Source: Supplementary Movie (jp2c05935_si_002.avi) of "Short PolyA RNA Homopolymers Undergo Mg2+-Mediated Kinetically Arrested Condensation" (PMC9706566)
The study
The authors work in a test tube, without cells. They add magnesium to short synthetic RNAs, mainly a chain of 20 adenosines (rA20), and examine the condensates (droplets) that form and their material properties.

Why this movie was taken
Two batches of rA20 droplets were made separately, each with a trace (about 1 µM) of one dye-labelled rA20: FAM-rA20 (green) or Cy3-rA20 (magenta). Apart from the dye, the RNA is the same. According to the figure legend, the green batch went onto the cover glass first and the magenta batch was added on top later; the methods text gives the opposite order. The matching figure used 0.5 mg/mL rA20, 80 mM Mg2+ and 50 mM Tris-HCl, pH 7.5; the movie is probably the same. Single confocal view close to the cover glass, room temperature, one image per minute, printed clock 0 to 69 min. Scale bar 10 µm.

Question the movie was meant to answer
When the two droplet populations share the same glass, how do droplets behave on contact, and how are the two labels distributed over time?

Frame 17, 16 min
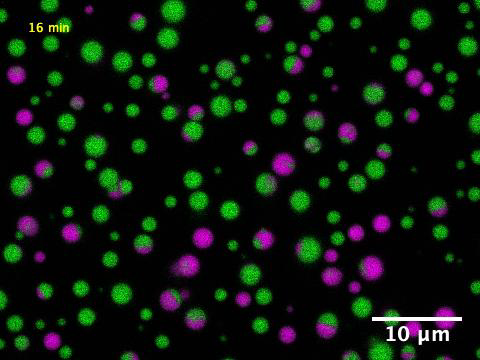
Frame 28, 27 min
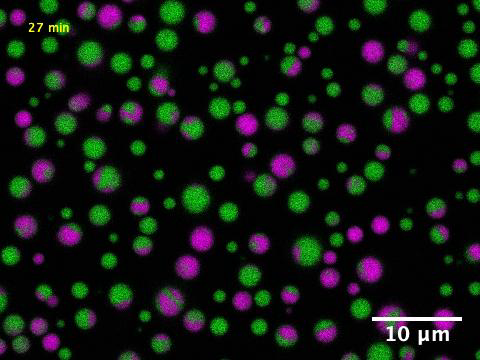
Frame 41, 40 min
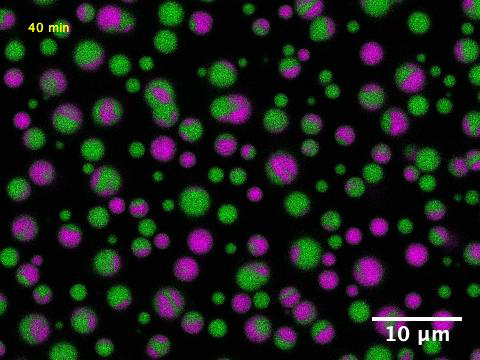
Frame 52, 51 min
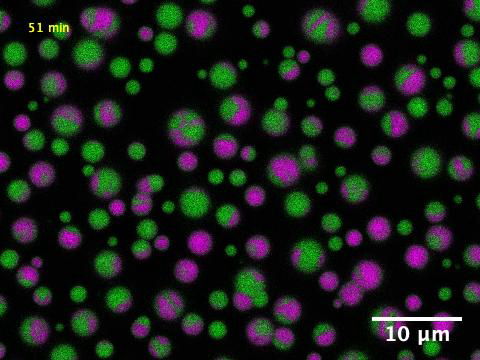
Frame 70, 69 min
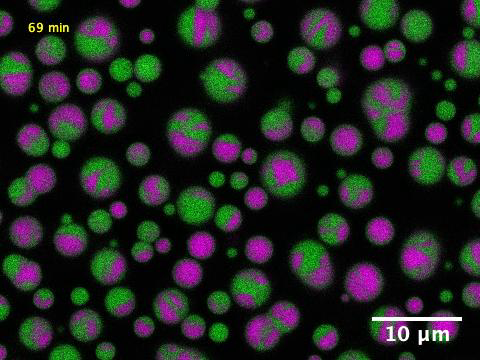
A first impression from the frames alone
A FAM-tinted seam appears between two fusing Cy3 droplets, as if their surface layers were trapped inside. Seen: two mostly Cy3 droplets touch at 51 min, and at 53 min a thin grey line crosses the joined body where they meet. It fades over the next minutes as the body rounds. Inference: the faint FAM rims on older Cy3 droplets may be real surface layers that fusion buries. This would make some internal stripes records of old surfaces, not of FAM droplets. In ideal viscous coalescence the first contact spot is stretched and thinned, so a seam across the whole width would suggest that the droplets flattened against each other before joining. One partner arrived already tinted with FAM, so it may instead have brought the layer in.

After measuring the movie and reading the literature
Fusing droplets sometimes bury their stained outer skins
Magenta RNA droplets slowly acquire a thin green-dyed skin, and in two of five late mergers between such droplets a clear green line appeared where the skins met, lasting several minutes in the one case that could be followed.

Two mostly magenta (Cy3) droplets join near the scale bar from 51 min. The first reader saw a grey line across the joined body and proposed that it came from their outer layers. The line is real. Before contact the green channel shows a closed ring round each droplet and a darker core. From frames 52-53 a FAM line about 0.5 µm wide crosses the body, with a Cy3 dip. Its excess is 29-35 grey levels to frame 58, above the maximum (28.3) of the same measure in 297 images of unfused late Cy3 droplets, and falls to 15.7 at frame 60.

The decisive tests, a labelled shell, swapped dyes and fast z-stacks, cannot be run from this file, so cause and flow are untested. What could be run is repetition, and it is mixed. Of five usable late Cy3-Cy3 pairs, two have a clear seam (the target and one at frames 64-65), one is marginal (frames 43-45), and two with visible rims keep none (frames 44-46, 49-50). Only the target shows a seam that lasts on a nearly round body; the other clear pair soon joined a third droplet. None of four early pairs exceeds its null, though that null is broad, and none of three FAM-FAM pairs does.

The link to rims is supported by their time course. FAM rims are nearly absent on new Cy3 droplets and grow about eightfold in the hour, also in droplets of constant size, while FAM droplets gain almost no Cy3 rim. The arriving partner had no internal band, so the stated refutation is not met; but a small droplet had fused on its contact side and its rim was brighter there, so the target may be a favourable case. Compression gives only a few levels of false green in simulation.

The rim's cause remains open: it is one-sided, and the authors' premixed control also shows FAM reaching beyond Cy3 at 40 min, so simple exchange is not the whole answer. Flattening before joining is only suggested, because the seam lengthens without weakening but is close to optical resolution.

The paper reports fusion without mixing, slow FRAP and long-lived stripes; rims are visible in Figures S3 and S5 without comment in the passages read. The same-label seam was not found there or in ten searches. I regard it as a modest extension of the paper's own result: secure for one event, likely but unproven as burial of a surface, and not general.

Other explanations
1. The arriving droplet brought a locally thicker layer: it absorbed a small Cy3 droplet about frame 49 on the later contact side, where its rim was brighter (48.7 against 30.6 at frame 50). No internal band was present. Still buries a rim, but a special one; about 15%.
2. Overlap of two rims or residual gap at contact. Explains frames 52-53 here, much of D and M, and possibly O, which was still necked when measured. Against for the target: excess unchanged at frame 58 on a nearly round body (eccentricity 0.55); FAM-FAM pairs do not show it. About 8%.
3. Compression or chroma blur. Simulated false green at most about 6 levels; matched nulls exceeded. About 5%.
4. Rims are a chromatic or focal offset. For: Figure S5 premixed droplets. Against: rims grow in droplets of nearly constant area (268 to 286 px, 224 to 226 px), and an optical rim should not survive inside a fused body. About 2% for the seam, more as a contribution to the rim.

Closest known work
PMC9706566 (source, opened): nearest. Same droplets; unmixed boundaries after FAM/Cy3 fusion, rims visible but not discussed. Left as new: a FAM line between two Cy3 droplets, apparently from their rims (2 of 5 late pairs clear). It cites Pab1 droplets that keep ring-like layers after sequential assembly, and slow-mixing chromatin droplets; those papers were not opened.
PMC10667521 (opened, passages): Whi3-RNA condensates whose arrested RNA keeps a record of addition order. Same idea of arrest storing history; no buried skin in the passages read.
PMC11788481 (opened, passages): simulated condensate fusion and arrest, with surface beads moving inside in homopolymers; no lasting compositional seam in the passages read.
PMC10044877, PMC13183982, PMC8905490: search abstracts only, not opened; DNA droplet fusion, UV-controlled fusion, ssDNA dynamics in coacervates.

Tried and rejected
Codec origin tested by re-encoding, earliest droplets and matched nulls. The first seam measure failed on rounded bodies ('one peak') and was replaced. My first null used a shorter line than the seam; it was rerun matched. A systematic search for two-lobed Cy3 bodies replaced hand-picked events and weakened the generality: M and N lack a lasting seam. Excluded as confounded by FAM patches or out-of-focus arrivals: A (frames 8-10), C (18-20), G (40-44), I (14-16), L (31-33), and O from frame 66; FAM-FAM pair R at frames 54-55 under the last measure, though the earlier measure there was low (0.015).

